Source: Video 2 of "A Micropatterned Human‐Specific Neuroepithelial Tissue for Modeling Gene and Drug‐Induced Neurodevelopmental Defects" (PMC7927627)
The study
The authors confine human pluripotent stem cells to micropatterned colonies on Matrigel-coated plastic, expose them to differentiation media in sequence, and study tissue organisation and the effects of mutations and drugs on it.

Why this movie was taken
It follows one mesoendoderm-primed colony live, to complement fixed, stained samples. Priming means 10 h in medium with Activin A, BMP4 and FGF2, followed by neural induction medium (N2B27). No inhibitor or test drug is mentioned for this movie. The line is not stated for it; H9 human embryonic stem cells are most likely. It is a single greyscale panel, apparently transmitted light (ESID detector on a confocal microscope), with no fluorescent marker. Part of one colony is in view, its outer edge towards the top and right. The clock (hours:minutes after the start of differentiation) runs from 34:00 to 56:12, one frame every 4 min. No scale bar is visible.

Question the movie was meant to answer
Does the form of the colony change over this period and, if so, where, when and how?

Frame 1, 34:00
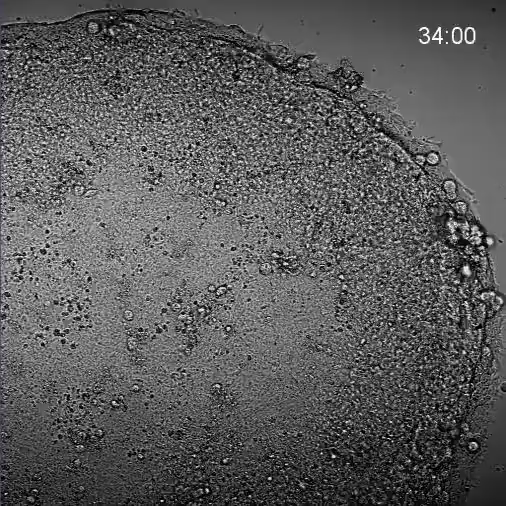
The colony is a confined sheet of human pluripotent stem cells leaving pluripotency. In other micropatterned cultures, packed inner cells form a polarised epithelium held together by apical junctions and anchored basally to matrix. Edge cells respond more strongly to BMP, because inner cells keep their receptors basolateral and secrete inhibitors such as Noggin. Activin and FGF support mesoendoderm, and cells taking that fate can loosen their junctions and migrate. This colony has had 24 h in N2B27 since its 10 h priming, so inner cells are probably turning neural while the edge retains mesoendodermal character; without markers, neither fate can be seen here. The movie tests whether such a sheet reshapes itself through proliferation, contraction or migration.

At 34:00 the colony is continuous and broadly rounded, with no obvious fold or opening. The interior is smooth and fine-grained, as expected of a flat, tightly packed epithelium, while a broad outer band is coarser, suggesting thicker or less ordered tissue. At the margin, a dark contour probably marks a step in thickness; beyond it, edge cells spread a thin fringe with fine protrusions, so they adhere and probe the substrate. Rounded cells cluster along the edge, either loosely attached, dividing or dying. Small dark bodies scattered over the interior are probably shed, dying cells, though vacuoles are possible.

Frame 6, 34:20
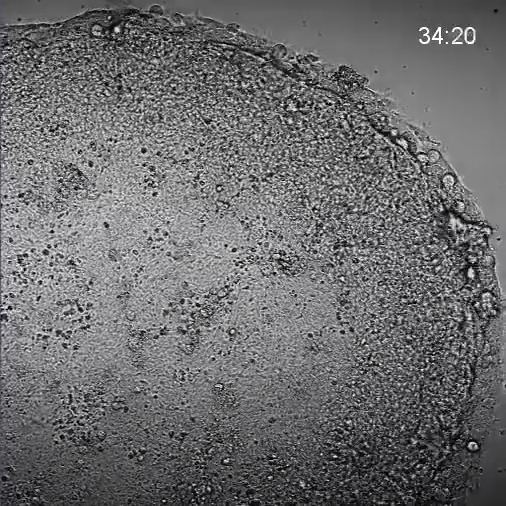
The colony holds its overall form for these 20 minutes, while its margin remodels cell by cell. Its rounded outline stays in place and the epithelium shows no fold or gap, so any sheet-wide contraction or growth is too slow to detect yet.

Activity is concentrated in the edge cells. The clump of rounded cells at the outer margin changes from a lobed cluster into a wedge drawn out toward the rim, while its neighbour further along the rim pulls in a blunt protrusion and rounds up. Actomyosin contraction and turnover of adhesions probably drive both changes; blebbing in dying cells could look similar. Several rounded cells nearby barely move, so they are held to the colony rather than floating, but 20 minutes cannot separate mitosis from death.

In the interior, most clusters of dark bodies keep their positions, so if these are shed cells, they remain stuck to the sheet. The slightly altered grain there is probably focus drift, not a change in the epithelium.

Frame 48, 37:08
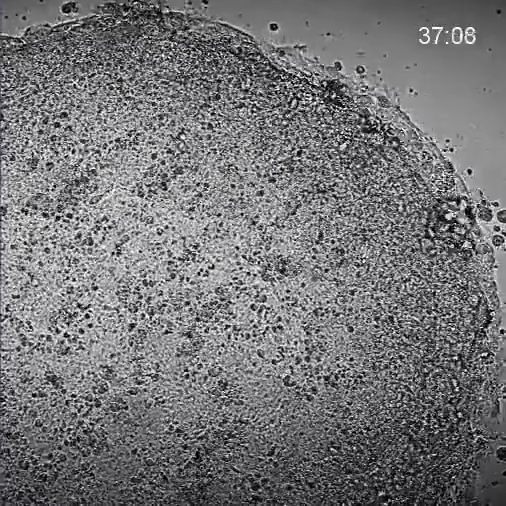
The colony keeps its rounded form and stays continuous, but it sheds rounded bodies at its rim and carries more of them over its interior. At the outer shoulder, the disordered patch of edge cells becomes a rough mound, and dark round bodies collect just outside it from about 34:48 onward. A large rounded cell nearby bulges past the margin around 35:44, while the row of smooth, round cells along the edge largely disappears. Some probably respread or joined the mound and others detached; blebbing and apoptosis would fit the shed bodies, but no death marker confirms this.

Over the interior, the dark bodies become more numerous, rising steadily to roughly two and a half times their starting number by 37:08, and more evenly scattered. About half of them still hold their places nearly an hour after 34:20, and about a quarter do by 37:08, so they stick to the sheet for a while and turn over gradually. Packed epithelia commonly extrude dying cells while neighbours close the gap, and no gap opens here. The smooth centre also grows grainier, perhaps because it thickens, though a focus shift could contribute.

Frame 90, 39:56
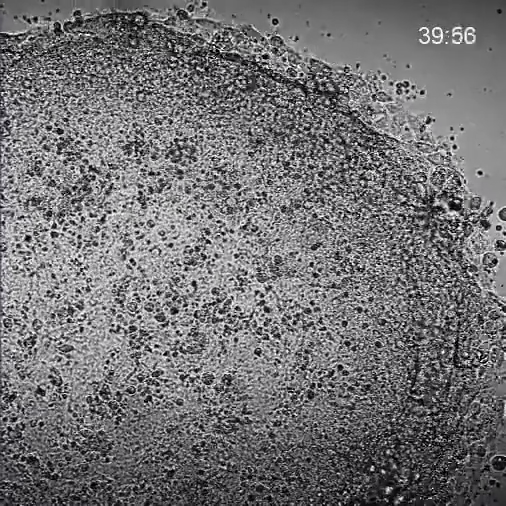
The colony is separating into a compact body and a loose border. Along the outer shoulder, the dense tissue draws in slightly and gains a sharper dark contour, clearest from about 38:32. Outside it, the thin rim becomes a wider, ragged fringe of spread cells, rounded cells and shed bodies. The dense edge probably contracts and thickens through actomyosin tension while outer cells loosen their junctions and stay adherent or crawl outward. An epithelial-to-mesenchymal change would fit mesoendodermal edge cells, but death and detachment clearly contribute to the look, and no marker separates them.

The rough mound persists but becomes more compact, with dark streaks converging on it at 39:56, perhaps because the surrounding sheet is pulled toward it. A second rough patch appears farther down the flank by about 39:00 and persists, so thickening is not confined to one site. Nearby dark lines run along the edge and could be early ridges, though compression makes them uncertain.

The interior remains continuous, and its dark bodies look larger and more clustered, consistent with continuing cell extrusion.

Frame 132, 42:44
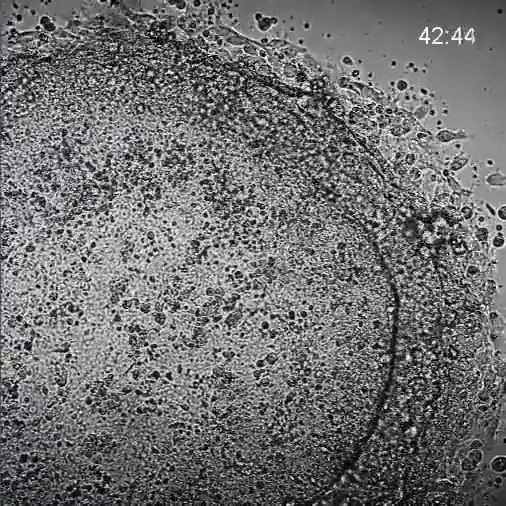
The epithelium is forming a fold or sharp step parallel to its rim, its first large change of form. A faint line inside the flank at 39:56 darkens from about 40:20, is a continuous line by 40:36 and reaches full contrast by about 41:30, then lengthens in both directions into a smooth arc, separating a fine-grained inner disc from a coarse, probably thicker belt. So one of the lines I called possible early ridges is real. The arc drifts slightly inward, and neither side tears.

Its steady, local growth fits a sheet bending as actomyosin tension builds, perhaps helped by proliferation in the confined tissue. The arc could instead be the front of belt cells sliding over the inner sheet; transmitted light does not show which way the tissue bends.

The first rough mound persists outside the arc, while the second loses its distinct form beside it. At the rim, the fringe widens and spindle-shaped, separated cells appear from about 41:48, strengthening the case for EMT-like migration, although shedding continues.

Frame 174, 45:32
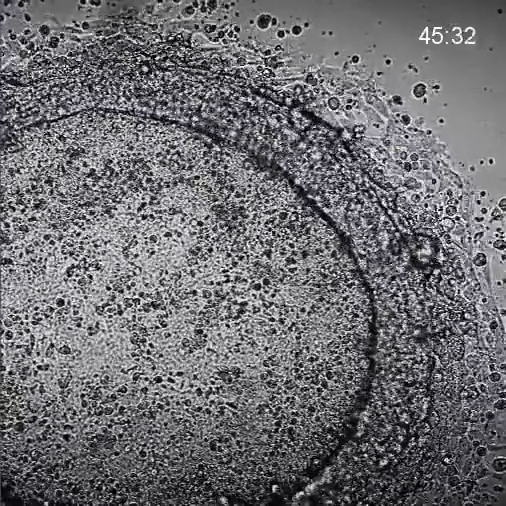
The fold is spreading around the colony, turning a local bend into a ring-like boundary that now encloses most of the visible inner sheet. From the flank, it climbs through the outer shoulder by about 43:40, appears faintly along the upper side by 44:08, and is nearly continuous there by 44:36. On the flank it also creeps steadily inward, narrowing the inner disc, while the upper stretch barely moves.

Because the fold follows the rim, its position is probably set by edge-to-centre differences in fate, thickness or tension. Circumferential actomyosin contraction could advance it like a purse-string; the belt could instead be rolling over, or sliding across, the inner sheet, and transmitted light cannot separate these.

At the shoulder the dense outer edge also draws in, fitting contraction of the compact tissue, while elongated fringe cells spread outward as a looser layer, consistent with EMT-like migration. The rough mound rearranges into a compact ring-shaped knot. Dark bodies persist over the still continuous interior.

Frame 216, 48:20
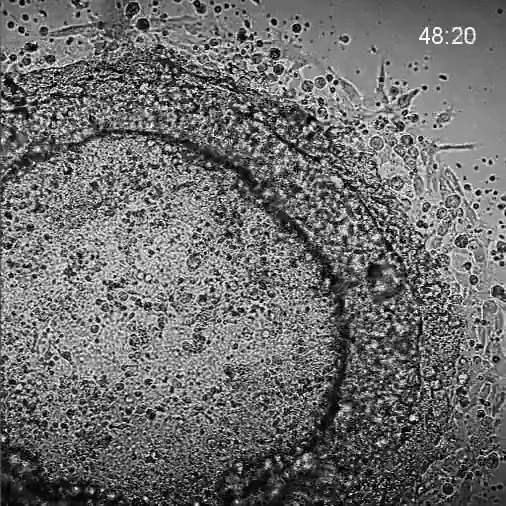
The fold is closing in on the centre from every visible side. The flank creeps inward steadily, and the upper stretch, which barely moved before, is also advancing by about 46:40. A dark, lumpy front also rises along the opposite lower side, so the inner disc shrinks by convergence, which stage drift could not produce.

Belt tissue moves centreward too, at roughly 60% of the speed of the fold's edge, while the disc just ahead of the fold shifts far less. The rough knot, if it is the same structure throughout, travels from the outer contour into the belt, while that contour shifts less. This favours a sheet rolling over or sliding across the inner disc over simple local bending. A fixed, stained tissue from the same study fits: its rim is raised and leans inward over a ZO-1-lined sheet, with a sharp crease between them, though its age is not given. A contractile actomyosin ring at the fold could help pull, probably with tension across the outer belt, but neither is visible. The epithelium shows no tear.

Outside, the compact edge retreats as spindle-shaped and multi-pointed cells stand farther apart, with one extending a long, thin process outward from about 47:52. This again fits EMT-like dispersal, opposite in direction to the belt's movement.

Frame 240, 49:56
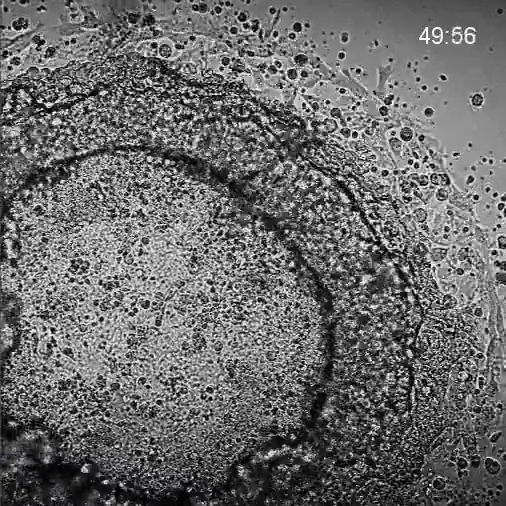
The fold is now closing into an almost complete ring around the inner sheet. Its last missing stretch, on the side away from the flank, enters view from about 49:24 and is distinct by 49:56, while the upper stretch and flank keep creeping inward and the lumpy lower front rises. Convergence from opposite sides again rules out stage drift, and its slow, steady pace fits sustained tension or tissue flow better than abrupt buckling.

The belt does not move as one piece. Its tissue drifts inward at about 70% of the edge's speed and the rough knot blurs and hardly moves, while the fold's inner edge advances away from it and the darkening outer contour draws in to meet it. The belt therefore widens as it advances. A sheet rolling over, with new tissue feeding the fold, remains plausible, as does unequal stretching within the belt.

Outside, the long, thin process persists to about 49:20 and is gone one frame later, at 49:24, so its cell probably retracted it within minutes, while other elongated cells remain spread. The inner sheet stays continuous as its exposed area shrinks.

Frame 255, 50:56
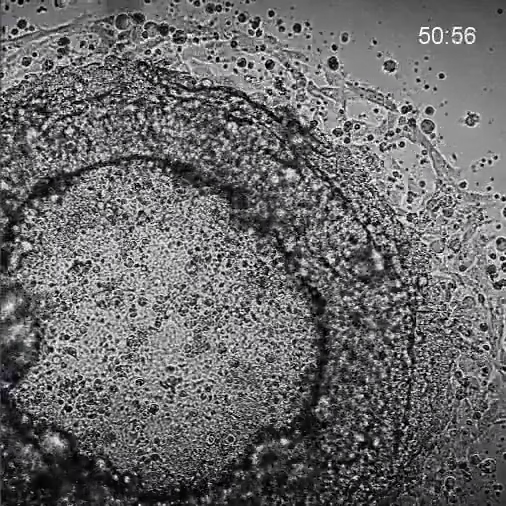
The fold keeps closing on the inner sheet, but unevenly. Its fastest stretch is on the side opposite the flank, where the newly visible edge swells inward as a thick, lumpy lobe, while the upper stretch and flank creep only slightly and the lumpy lower front edges further in. A uniform contractile ring should close more evenly, so local differences in tissue thickness, tension or supply probably set the pace. The bulky lobes look more like piled-up or overhanging tissue than a sharp crease, which favours rolling or sliding over the disc, though transmitted light cannot show height.

The rough knot drifts only slightly, and the outer contour draws in a little at the shoulder, where it now runs as roughly parallel dark lines, perhaps secondary creases.

The fringe cells change faster: elongated cells rearrange within the hour, briefly framing an open gap around 50:16 and later lining up end to end along the outer border. This fits motile, mesenchyme-like cells that still make contacts. The inner sheet shows no tear.

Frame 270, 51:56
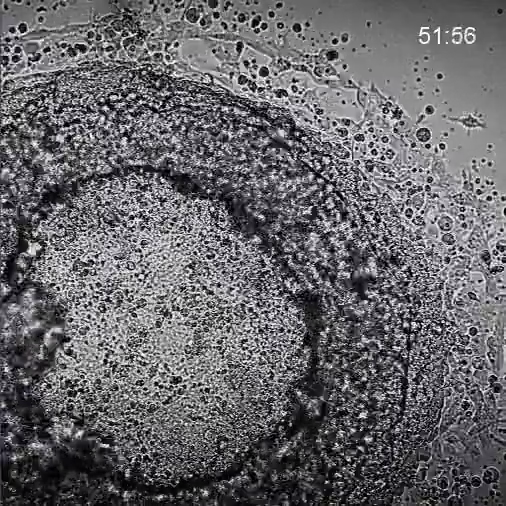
The fold keeps closing, and its lower stretch now comes fully into view, so the inner sheet is ringed by an almost continuous edge. Every side advances in this hour, fastest at the lumpy lobe opposite the flank. Meanwhile, clusters of dark bodies on the exposed sheet barely move as the fold draws nearer. The centre is therefore not being squeezed together; the belt is probably covering its periphery, which strengthens the case for rolling or sliding over the disc. Compression confined to the disc's hidden edge remains possible, and the bodies may only report the sheet's upper surface.

The rough knot shrinks to a dark spot and drifts slightly along and inward, still more slowly than the fastest lobe.

Outside, a rounded cell lying apart from the colony puts out pointed processes and becomes spindle-shaped, so it is alive, adherent and probing. Nearby fringe cells reshape to frame open gaps, consistent with motile, loosely connected mesenchyme-like cells.

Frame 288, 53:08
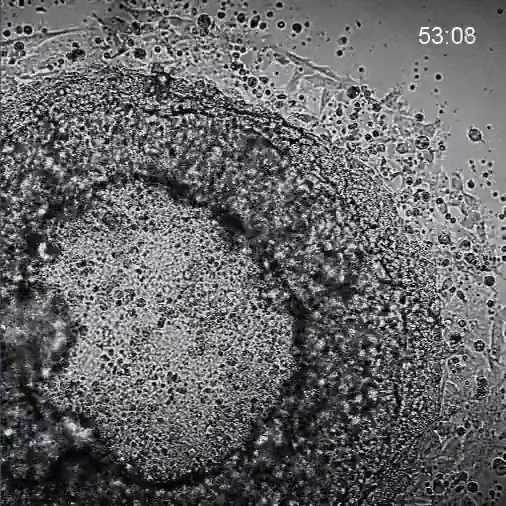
The fold keeps tightening around the inner sheet at a slow, steady pace, and belt tissue behind it on the flank moves inward too. The remnant of the rough knot, if it is the same structure, drifts inward about twice as far as the fold nearest it, while belt tissue closer to the edge moves less far than the fold. The belt therefore flows unevenly rather than as one sheet, which fits traction or tissue flow feeding the fold. The rounded lobe opposite also pushes further over the disc, while the lower edge barely advances.

At the shoulder, the smooth outer contour breaks up into shorter, parallel ridges, and the finer-grained tissue outside it looks broader, perhaps a thinner layer stretched behind the retreating thick belt. A compact dark clump appears at the upper outer edge by about 52:44 and stays, perhaps tissue contracting locally or cells piling up.

The isolated spindle-shaped cell pulls in its processes between about 52:04 and 52:20 and rounds up, then shifts outward and shows a short point again by 53:08. Its spreading was therefore brief but repeatable, which fits a probing, weakly attached cell better than early death or mitosis, and no division is visible. Other fringe cells remain elongated.

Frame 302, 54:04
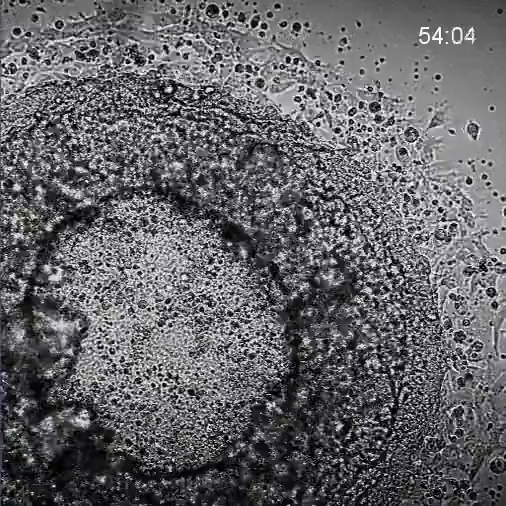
The fold keeps closing on the inner sheet, now from all sides, and its edge is becoming more even. On the upper part of the side opposite the flank, a ragged, broken edge consolidates into a smooth, dark arc by about 53:56, and this arc and the upper stretch now advance furthest, more than twice as far as the flank. Continuous tension along the rim, perhaps an actomyosin cable, could smooth it this way, as could belt tissue filling the gaps. The rounded lobe below still advances further than the flank, and the lower edge, nearly stalled before, moves inward too.

A bright patch on the fold near the lobe travels inward and along the edge, so belt tissue also flows around the ring. Dark bodies on the exposed disc hardly move meanwhile, again favouring covering over squeezing.

The upper outer contour draws in with the belt, and its dark clump loosens into rounded, clear-centred cells, favouring piled-up cells over a contracted knot. The isolated cell rounds up around 53:30 and puts out short points again from about 54:00, so it keeps probing, which argues against early death.

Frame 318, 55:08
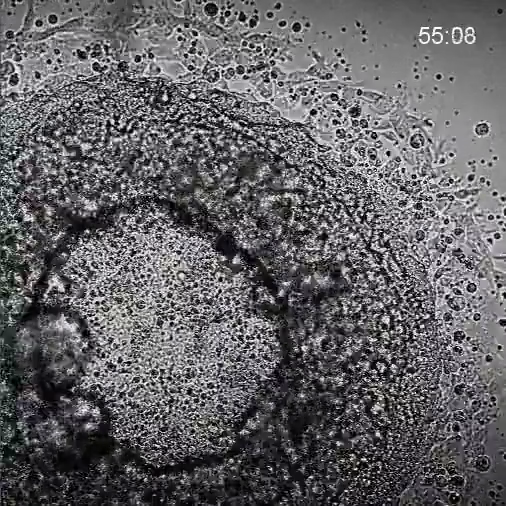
The fold keeps closing on the inner sheet at its usual slow pace along the flank and shoulder, while the upper stretch, so advanced at 54:04, slows and the lower edge creeps. The lobe opposite the flank changes shape more than position. Its tip nearly stalls, while a dark border sharpens around it from about 54:36 and marks it off from the lumpy lobe below, so its lead over the flank, noted at 54:04, has not continued. The rounded outline fits a bulging mass with its own surface tension, perhaps rolling or overhanging the disc. A flat sheet sliding inward explains it less well, though focus could sharpen the border and height remains unseen.

A dark lump on the upper flank travels inward with the fold, so tissue moves with that edge. The shoulder's outer contour also draws in slightly, consistent with belt-wide tension or flow.

A second cell stands free of the fringe by about 54:12, rounds up, and by 54:44 has drawn back against a rounded cell at the border, so fringe cells can detach and make contact again. The isolated cell shifts slightly outward and is round again by 55:08, so its extensions are reversible probing. Other fringe cells stay elongated and loosely connected, and the inner sheet shows no tear.

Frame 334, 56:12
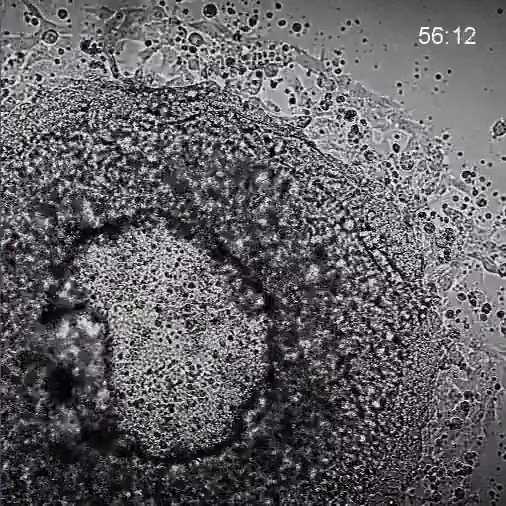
The fold keeps closing on every side, and the stalled lobe opposite the flank surges again, so its pause at 55:08 was brief. From about 55:40 it spreads along the ring and joins the lumpy lobe below. By 56:12 they share one nearly straight front, with a dark patch behind it that is probably the remnant of the cleft. Cohesive tissue under rim tension would join and flatten this way, and this weakens my reading of a separate rounded mass. The flank, upper stretch and lower edge advance less, leaving the inner sheet as a narrowing oval, still open and without a visible tear at the movie's end.

The dark lump on the upper flank blends into the fold, as if belt tissue is absorbed there. At the rim, fringe cells open wider gaps while the compact outer edge draws into smooth arcs between them, fitting tension pulling against remaining attachments. The isolated cell moves farther outward and turns angular, so it is alive and probably crawling.

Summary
A confined sheet of differentiating pluripotent cells turned from a flat, continuous epithelium into a thick ring around a shrinking central disc. From 34:00 to about 39:00, mainly edge cells remodelled while rounded, probably dying cells accumulated at the rim and over the interior. By 39:56 a compact body had separated from a ragged border. A fold or step appeared faintly inside the flank by 39:56, became a continuous line by 40:36, spread along the upper side by 44:36, and formed an almost complete ring by 49:56 to 51:56. The flank kept moving inward at a nearly steady pace to the end, leaving an oval about a third of the exposed area seen at 49:56. Meanwhile, spindle-shaped cells spread outside the compact edge from 41:48, resembling EMT. Tension from actomyosin, combined with inward tissue flow, probably drives closure, with edge-to-centre differences in fate or thickness setting its position. Neither force nor fate is visible here, and proliferation may contribute. In another micropatterned neural system (dual SMAD inhibition with Matrigel), thickening also starts at the edge and forms a ring within a day [PMC12570318].

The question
Yes, the colony changes form, and the movie answers where and when clearly, but how only partly. The frames from 34:00 to 37:08 show a continuous sheet without a fold. The fold starts inside the flank between about 39:40 and 40:36, follows the rim by 44:36, and encircles the disc by 51:56. Frames 49:56, 53:08 and 56:12 show steady, uneven closure from all visible sides, which stage drift cannot explain. Belt tissue moves centreward at roughly half to two thirds of the edge's speed, while the disc just ahead of it moves far less. This favours rolling or sliding over simple bending or squeezing. The study's fixed, stained tissue (Supplementary Video 1) supports rolling: its rim rises and leans inward over a thin sheet, ZO-1 lines the crease, and phospho-myosin lies mainly over the rim's outer face and crest. Its age is not stated, so it need not match this colony. Transmitted light cannot show height or layering, only part of one colony is visible, and the movie ends before the ring closes.

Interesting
The exposed disc may be covered rather than constricted. Dark bodies on it barely move as the fold nears (51:56, 54:04), and the stained tissue shows a rim overhanging the sheet. I am fairly sure of the covering, less sure that disc cells survive beneath, because the bodies may not report the tissue under them. Live confocal z-stacks with a membrane reporter and mosaic nuclear labels would show whether disc cells persist under the belt and whether the crease closes into a lumen.

The ring starts at one place and closes unevenly; the lobe opposite the flank surges, pauses and merges with its neighbour by 56:12. The pattern is clear, its cause uncertain: tissue supply or local tension could set the pace. Laser cuts in the fold, local myosin or ROCK inhibition, and live myosin imaging across replicate colonies would test this.

Edge cells disperse outward as the compact tissue retracts. EMT-like loosening might release the rim's anchorage and permit folding, but this is a guess from timing. Live Brachyury and E-cadherin reporters, with BMP or Nodal signalling blocked after priming, would test whether preventing dispersal delays the fold.

